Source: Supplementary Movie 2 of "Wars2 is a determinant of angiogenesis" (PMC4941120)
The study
The authors study Wars2, which encodes the mitochondrial tryptophanyl-tRNA synthetase, in rats, cultured human endothelial cells and zebrafish. In zebrafish they inject a morpholino that blocks translation of wars2 and examine the blood vessels and heart of the embryos.

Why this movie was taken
It is the control, captioned "whole embryo", for matching movies of embryos given 0.5 or 1.0 ng of wars2 morpholino. The line is Tg(flk:EGFP), in which endothelial cells, including those of the trunk vessels, carry green fluorescent protein; here the signal is shown in greyscale. Lightly anaesthetised live embryos were embedded in low-melt agarose in a 96-well plate and filmed by automated fluorescence time-lapse, starting at 20 h post fertilization. Single panel, 72 frames. The frame interval, end time and scale are not given, and no clock or scale bar is seen in the first and last frames. The exact control treatment is not stated for this movie; elsewhere in the paper controls received a non-targeting morpholino.

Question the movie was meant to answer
How does the labelled vasculature of the trunk change over time in an embryo without wars2 knockdown?

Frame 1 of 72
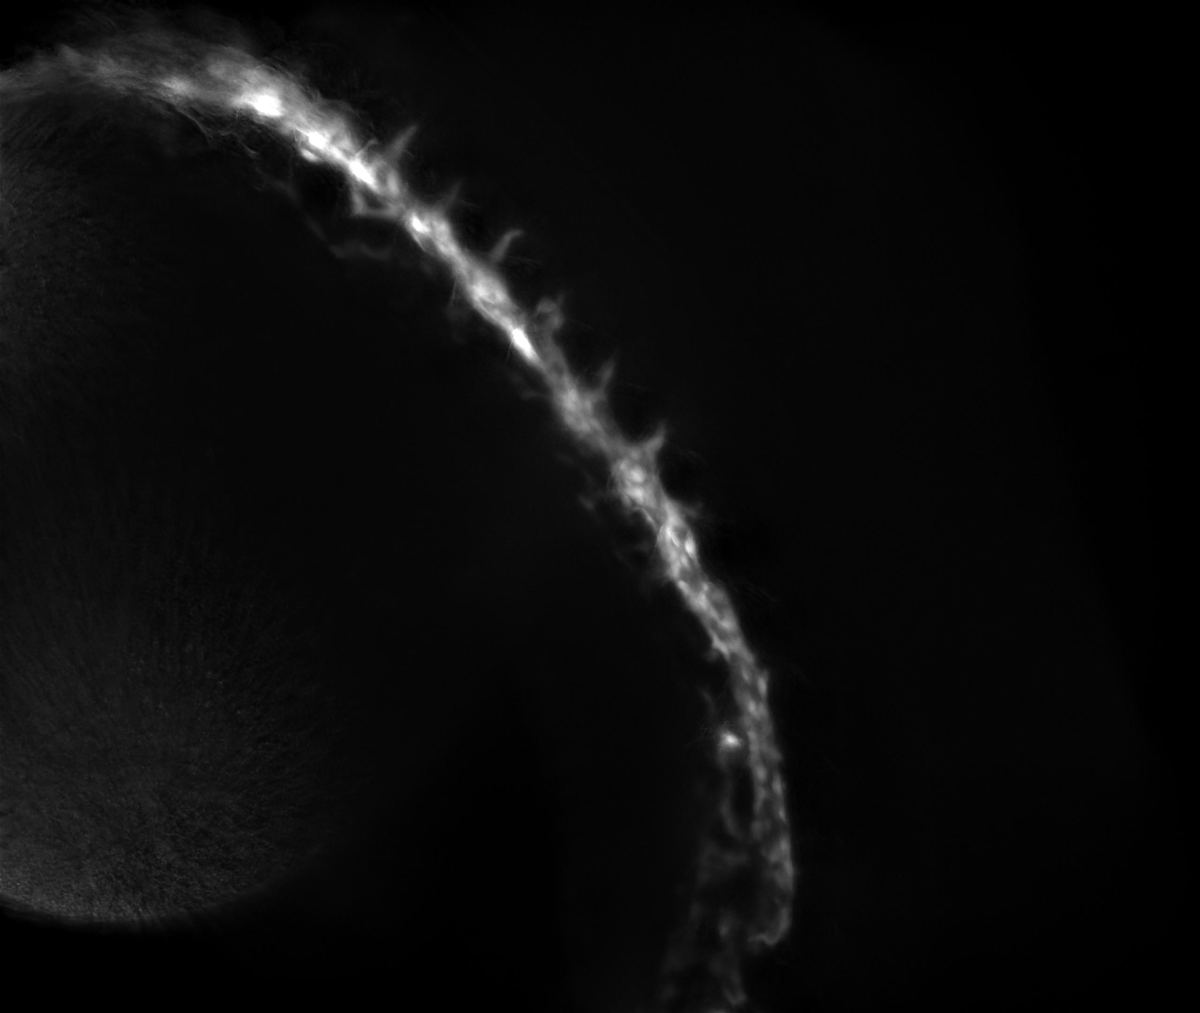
The endothelial cells of the trunk have assembled into an axial cord beneath the notochord, and the first intersegmental vessels are starting to sprout from it. The flk:EGFP reporter marks these cells. In zebrafish generally, angioblasts gather at the midline to form the dorsal aorta, with the cardinal vein taking shape beneath it. Vegf from the somites then draws aortic tip cells dorsally along somite boundaries, and stalk cells follow them by migrating and dividing. The sprouts later join along the back as the dorsal longitudinal vessel.

Such growth needs protein and energy. Wars2 charges the tRNA that carries tryptophan into mitochondrially made proteins, including respiratory-chain subunits. This embryo, without wars2 knockdown, sets the normal pace against which knockdown embryos can be judged.

Here about half a dozen short, pointed sprouts leave the dorsal side of the cord at fairly regular intervals, some slanted or forked like exploring tip cells. None has reached a neighbour. The cord nearer the tail is still nearly smooth, consistent with head-to-tail maturation. Aorta and vein cannot be told apart with confidence. Looser labelled strands on the ventral side are probably venous or still-assembling endothelium. The dim yolk glow is probably autofluorescence.

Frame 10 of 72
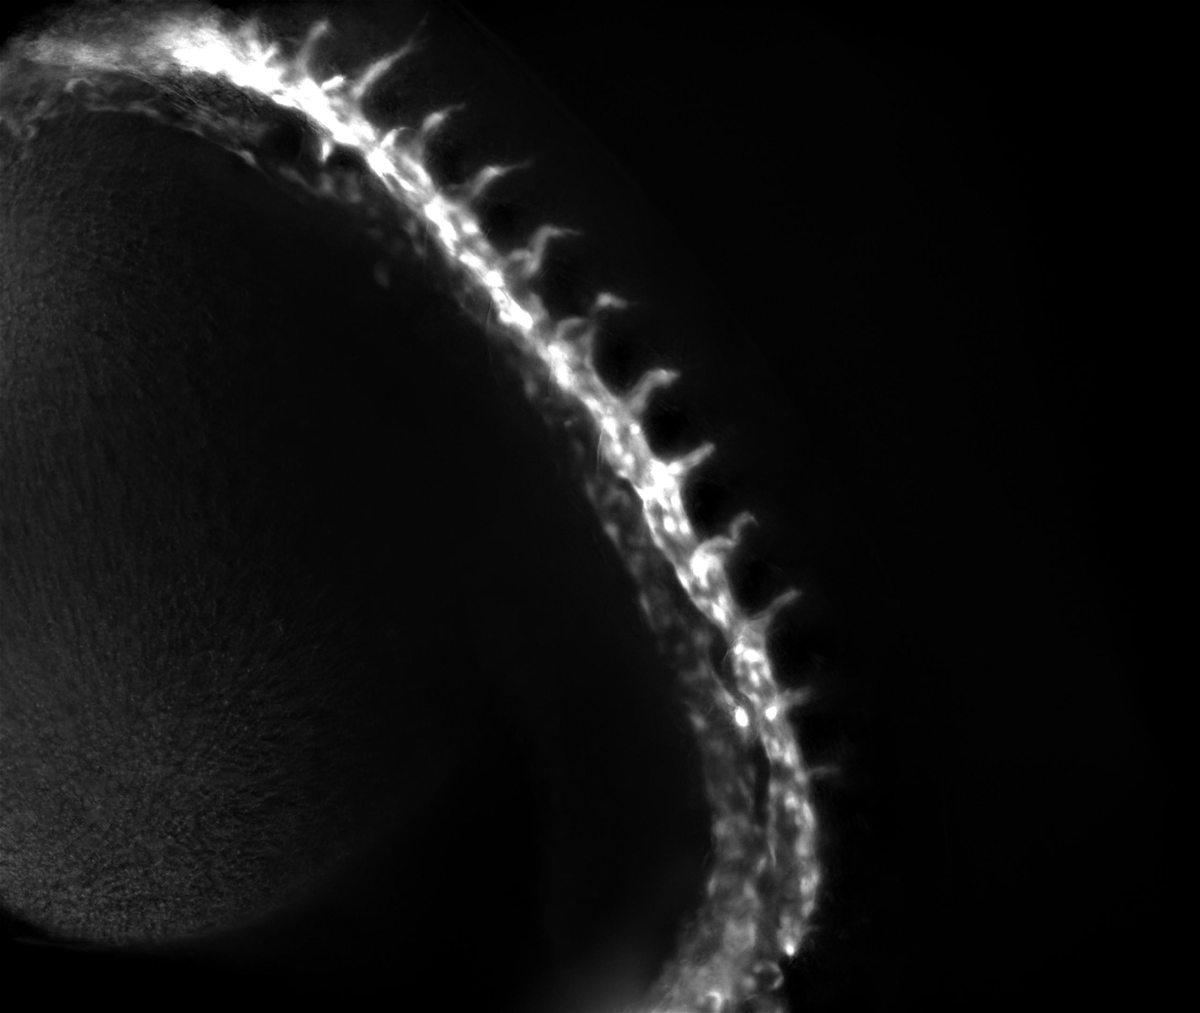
Sprouting is spreading tailward as the first intersegmental vessels keep climbing. Every sprout seen earlier is now longer, and four new ones, shorter toward the tail, rise from cord that was nearly smooth, strengthening the head-to-tail reading. Many stalks slant, then kink with thin tips pointing tailward. This fits tip cells following chevron-shaped somite boundaries, which in zebrafish are permissive lanes between repulsive semaphorin-bearing somites. One leading cell is bright while its link to the cord is faint, probably a thinly stretched stalk. No sprouts have joined in view, so the dorsal longitudinal vessel has not visibly begun.

Beneath the cord, the loose strands have grown into a dimmer, speckled band of flk:EGFP cells, split from it by a dark gap near the tail. This is probably the cardinal vein assembling below the aorta; in other work, venous-fated cells leave a shared cord ventrally. Most cells here cannot be followed singly, but one very bright cell on the band's side of the gap draws steadily closer to the cord and puts out a thin process headward, so the two layers are closing on each other. The brighter cord probably reflects reporter accumulation and added cells.

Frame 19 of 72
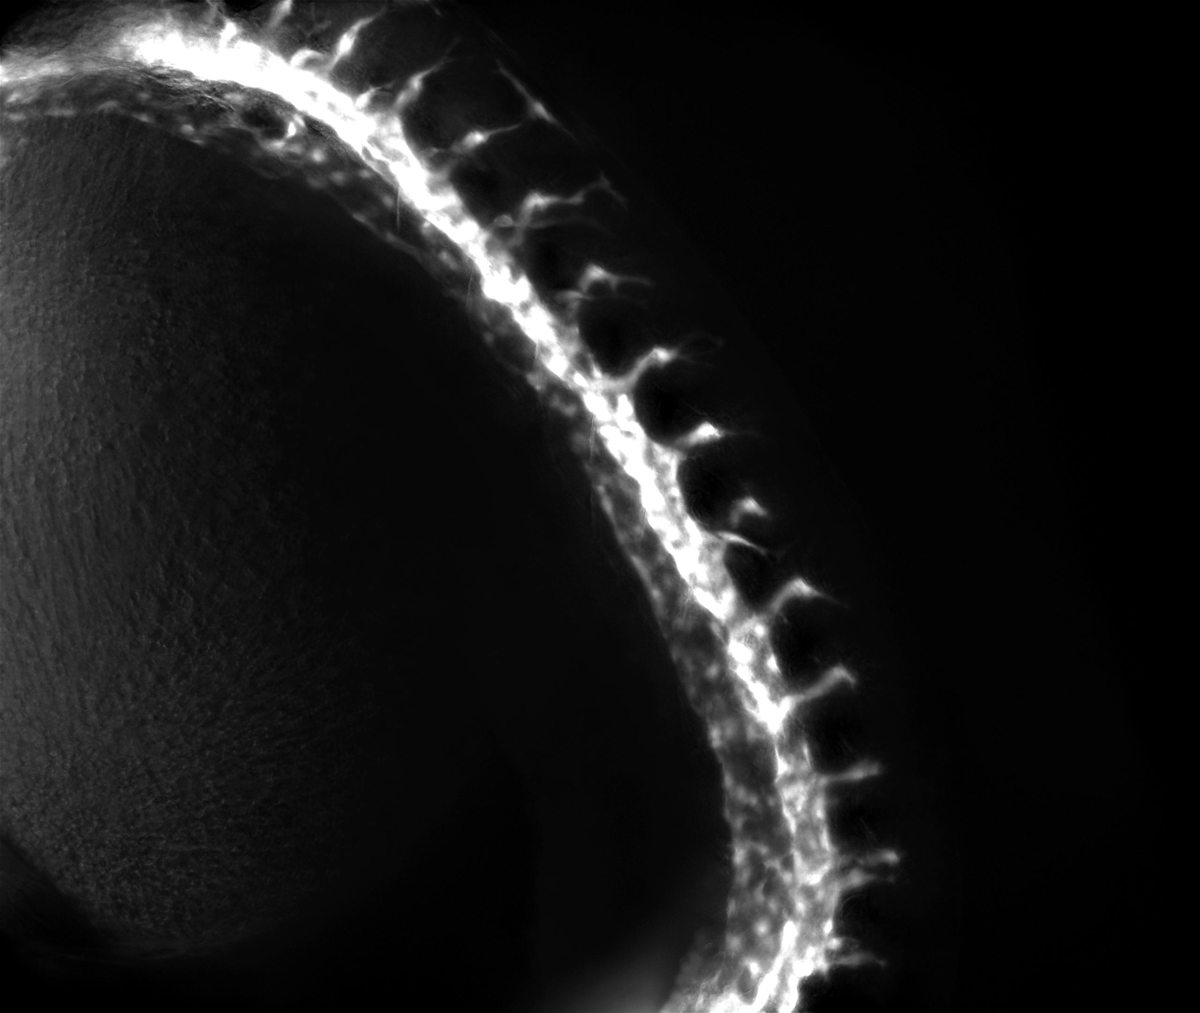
One of the headward intersegmental vessels has reached the dorsal side of the trunk, where its tip is turning to run along the body axis. Its leading cell crept up, then stretched quickly into a thin strand ahead of a brighter cell body, and now extends arms headward and tailward in a T. It is the first T seen whole: sprouts ahead of it are leaving the field, and at least one of them probably reached the back as early. In other zebrafish work, such T-shaped tips meet their neighbours to form the dorsal longitudinal vessel; no join is clear here. The next sprout tailward is starting to fork, while those behind it gain height slowly, perhaps pausing near the horizontal myoseptum.

Toward the tail, short sprouts have lengthened and about two more have appeared, so the head-to-tail wave continues. Fainter doubled strands beside some stalks may be the partner vessels on the opposite flank.

The ventral flk:EGFP band is denser and net-like, and the gap near the tail has narrowed step by step until strands cross it. The very bright cell beside that gap has merged with the cord at the base of a new sprout. This fits a venous plexus assembling against the aorta, with at least one endothelial cell joining the cord, although a small change of posture midway could have completed the contact.

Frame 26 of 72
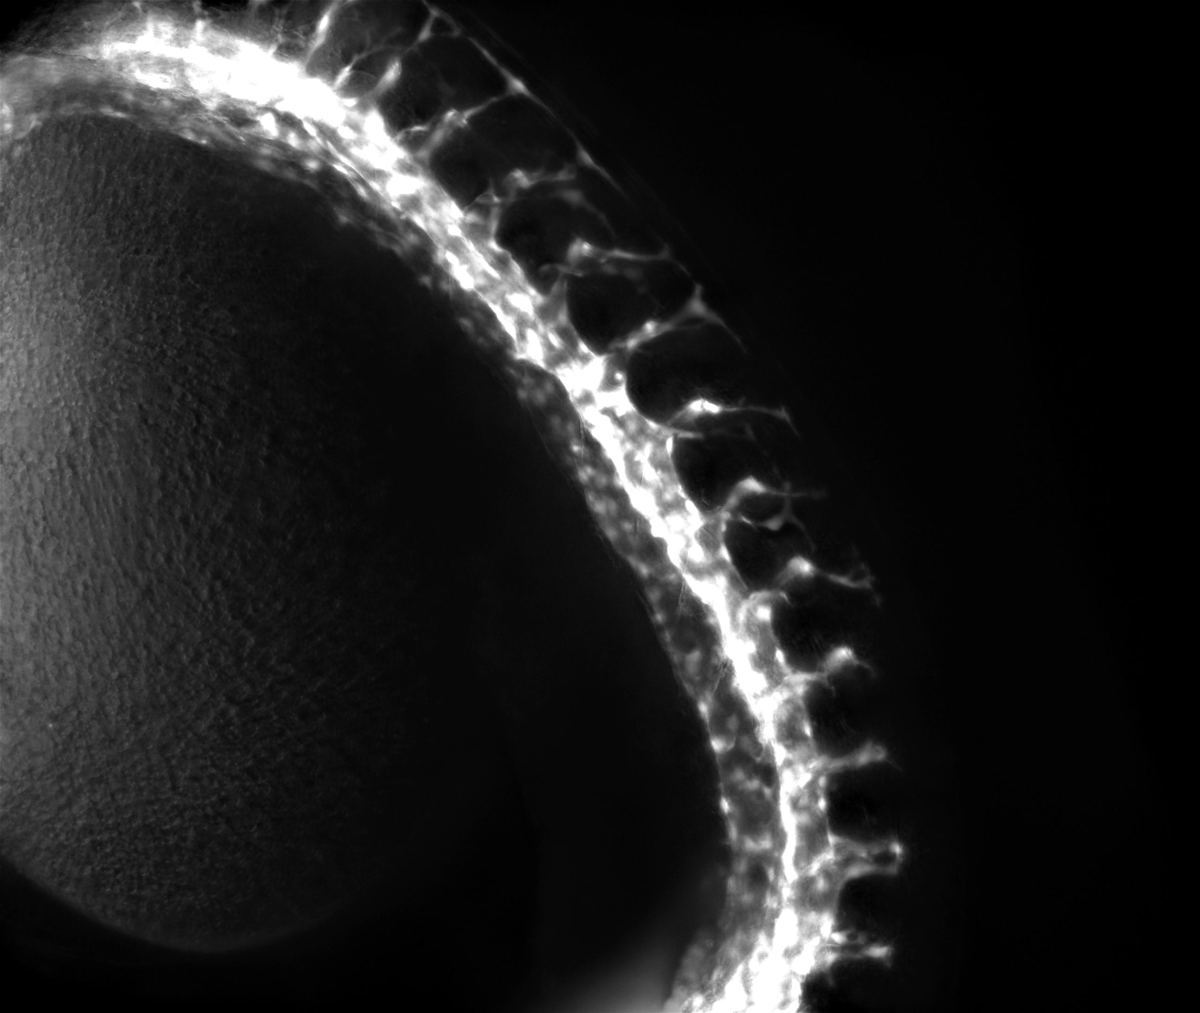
The headmost intersegmental vessels are now linking along the back, which begins the dorsal longitudinal vessel. The first T-shaped tip's arms have lengthened into a thin, nearly continuous strand reaching its neighbours on both sides. In other zebrafish work such tip-cell arms touch, form VE-cadherin junctions and later share a lumen; here, touching cannot be told from overlap, and no lumen is resolved.

The wave is not strictly head to tail. Farther tailward, one vessel quickly climbed to the dorsal side and spread a T, while its headward neighbour is only now reaching it. Several mid-trunk sprouts that had stalled at a bright kink now send thin processes dorsally, supporting a pause near the myoseptum followed by renewed migration. The tailmost sprouts gained little height.

The axial cord looks broader and is edged ventrally by a bright line, perhaps the aortic wall separating from the venous plexus, though a slight trunk shift or roll could contribute.

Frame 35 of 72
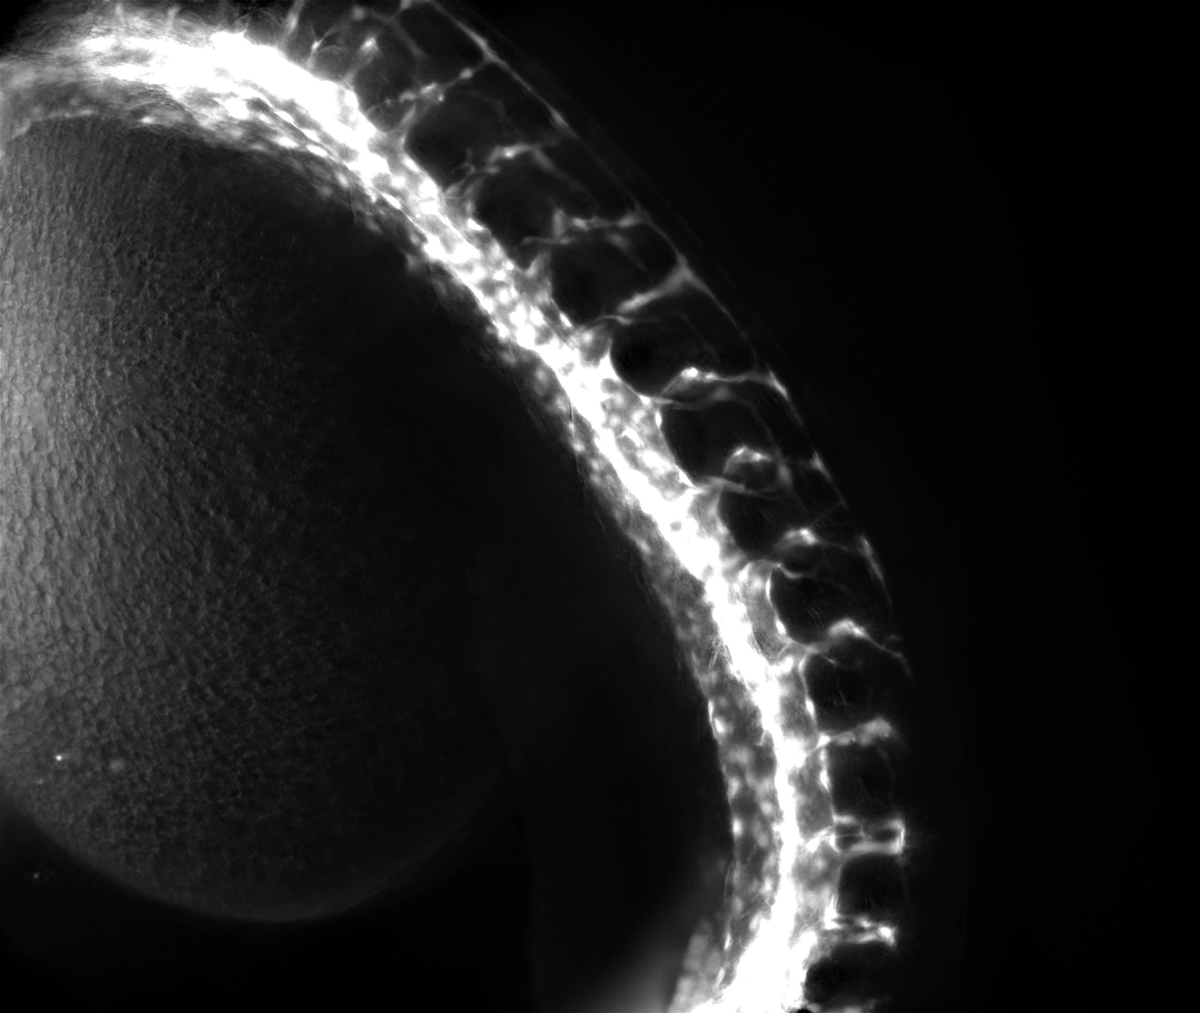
The mid-trunk tip cells have resumed their climb and are now turning along the back, extending the dorsal longitudinal vessel tailward. Three neighbouring sprouts that had only thin processes beyond the kink now carry brighter, spindle-shaped swellings at the dorsal side, with arms running mainly tailward, and the next one tailward still sends up only a thin, forked process. The thin processes led and the swellings thickened later, so cell bodies probably followed their filopodia. The kink stays bright, suggesting that a stalk cell remains there while the leading cell moves on.

Headward, the second T-shaped cell, the one that had climbed ahead of its neighbour, now appears to reach the next vessel with its tailward arm, although the mid-trunk arms still leave gaps. The tailmost sprouts again gained little height; the square loop there could be two stalks bridging at their tips or partners from opposite flanks.

Near the tail, the cord has bright edges around a dimmer, smoother interior, consistent with an aortic tube opening a lumen, though no blood flow can be seen. The ventral band looks narrower at mid-trunk, but the embryo's shift could explain this.

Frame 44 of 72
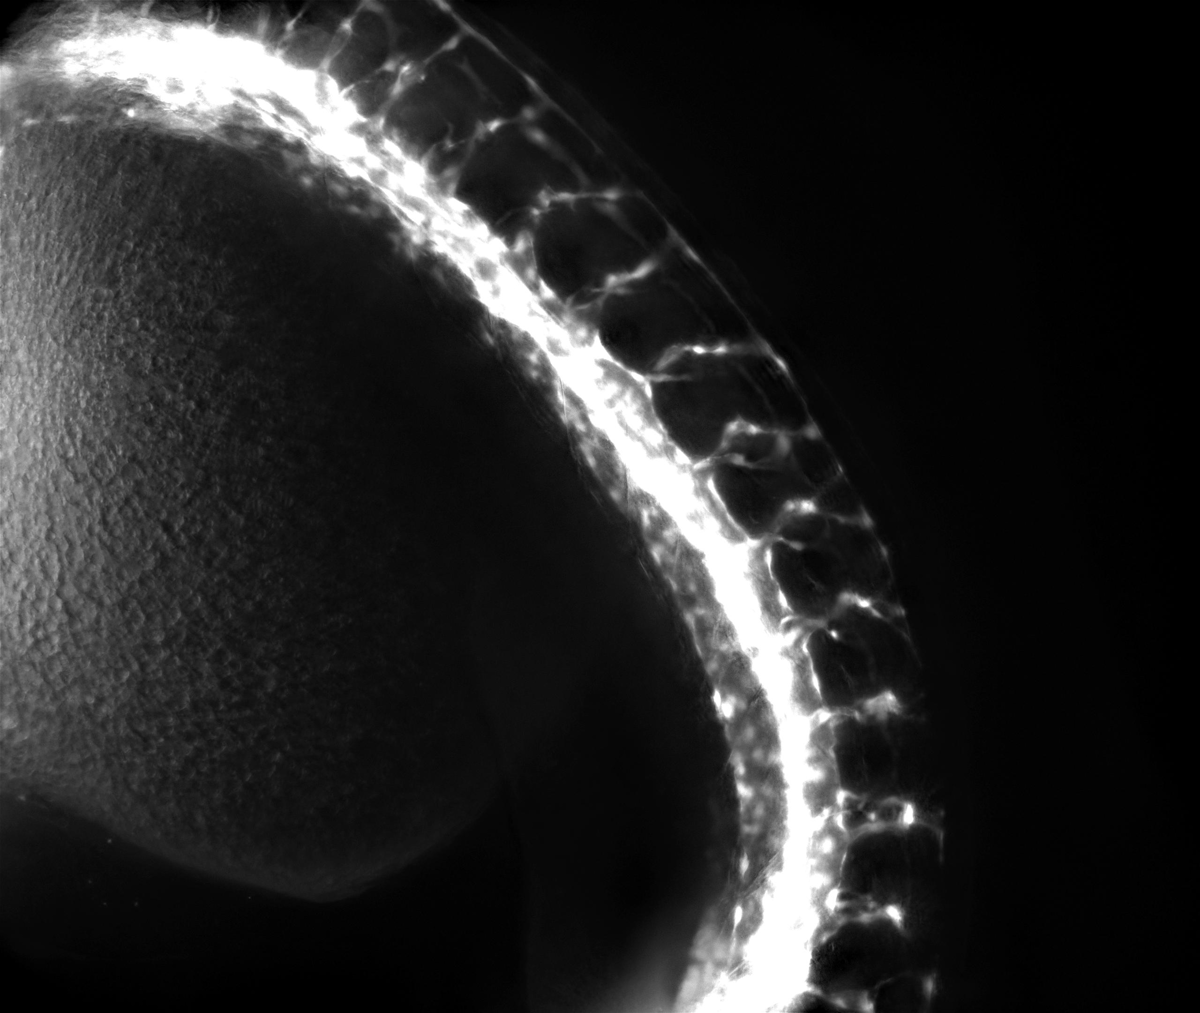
The dorsal longitudinal vessel is becoming nearly continuous through the mid-trunk, as neighbouring tip cells bridge the gaps between them. Their flk:EGFP arms now form a beaded line across several vessels, though true junctions still cannot be told from overlap. A fainter parallel line inside it is probably the opposite flank's strand, since in zebrafish this vessel starts as a left-right pair, each side joined from its own flank's tip cells [PMC8977097].

Behind one T-shaped tip, the stalk has straightened: the bright swelling at its kink stretched gradually along the vessel toward the back. Stalk cells therefore do not all stay at the kink; this one probably migrated or elongated, pulled partly by the leading cell. Other mid-trunk vessels keep their kinks.

Near the tail, the square loop has opened. Its headward strand lost its link to the bright tip and is left as a short, branched stump, while the other strand has resumed the climb, sending a thin process to the back, where it turns. Retraction of one strand or partners separating in depth could explain the opening. Still farther tailward, a vessel entering view has already reached the back and spread a T, ahead of shorter sprouts on its headward side, so vessels advance individually within the overall wave.

The cord's bright stripe has widened toward the tail, masking the possible aortic lumen. More endothelium, reporter accumulation or shifting focus could explain this.

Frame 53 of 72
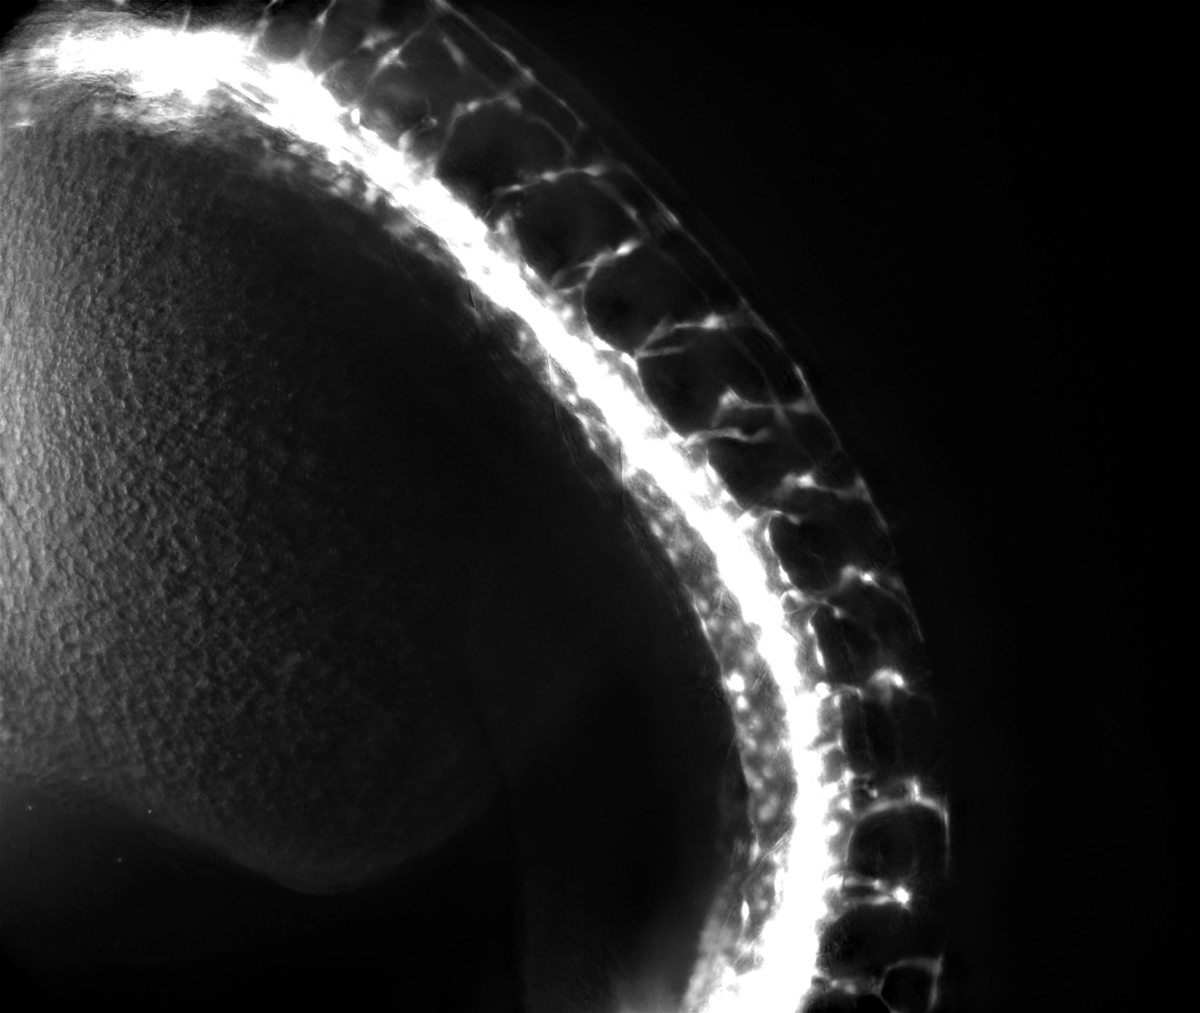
The intersegmental vessels are now mostly lengthening their dorsal connections rather than sending up new sprouts, and the clearest advance is near the tail. There, the formerly square-looped sprout's leading cell has extended its arm tailward along the back, while the thin climbing process has filled into a smoother, thicker arch. This repeats the mid-trunk order of thin process first and cell body later, probably as cytoplasm or a following stalk cell moves in. The short sprouts on either side still end in bright, compact tips, so restarts remain individual. Farther headward, the dorsal longitudinal vessel gains little beyond its existing bridges.

At one mid-trunk level, the fainter of two paired vessels has come apart. Its triangular leading cell first swelled, then over about three frames thinned into the inner longitudinal strand, leaving its stalk with a blunt end. That cell had spread arms along this inner strand since earlier, so it is probably the opposite flank's tip cell, its body moving onto the dorsal vessel while its stalk link stretched below detection or broke. A change of focal depth could add to the effect.

The headward cord lost its net-like texture over several frames, without any jump in position. Its signal is at the display limit, so filling-in by reporter brightness, or a slow focus change, explains this as well as remodelling. No circulation is visible.

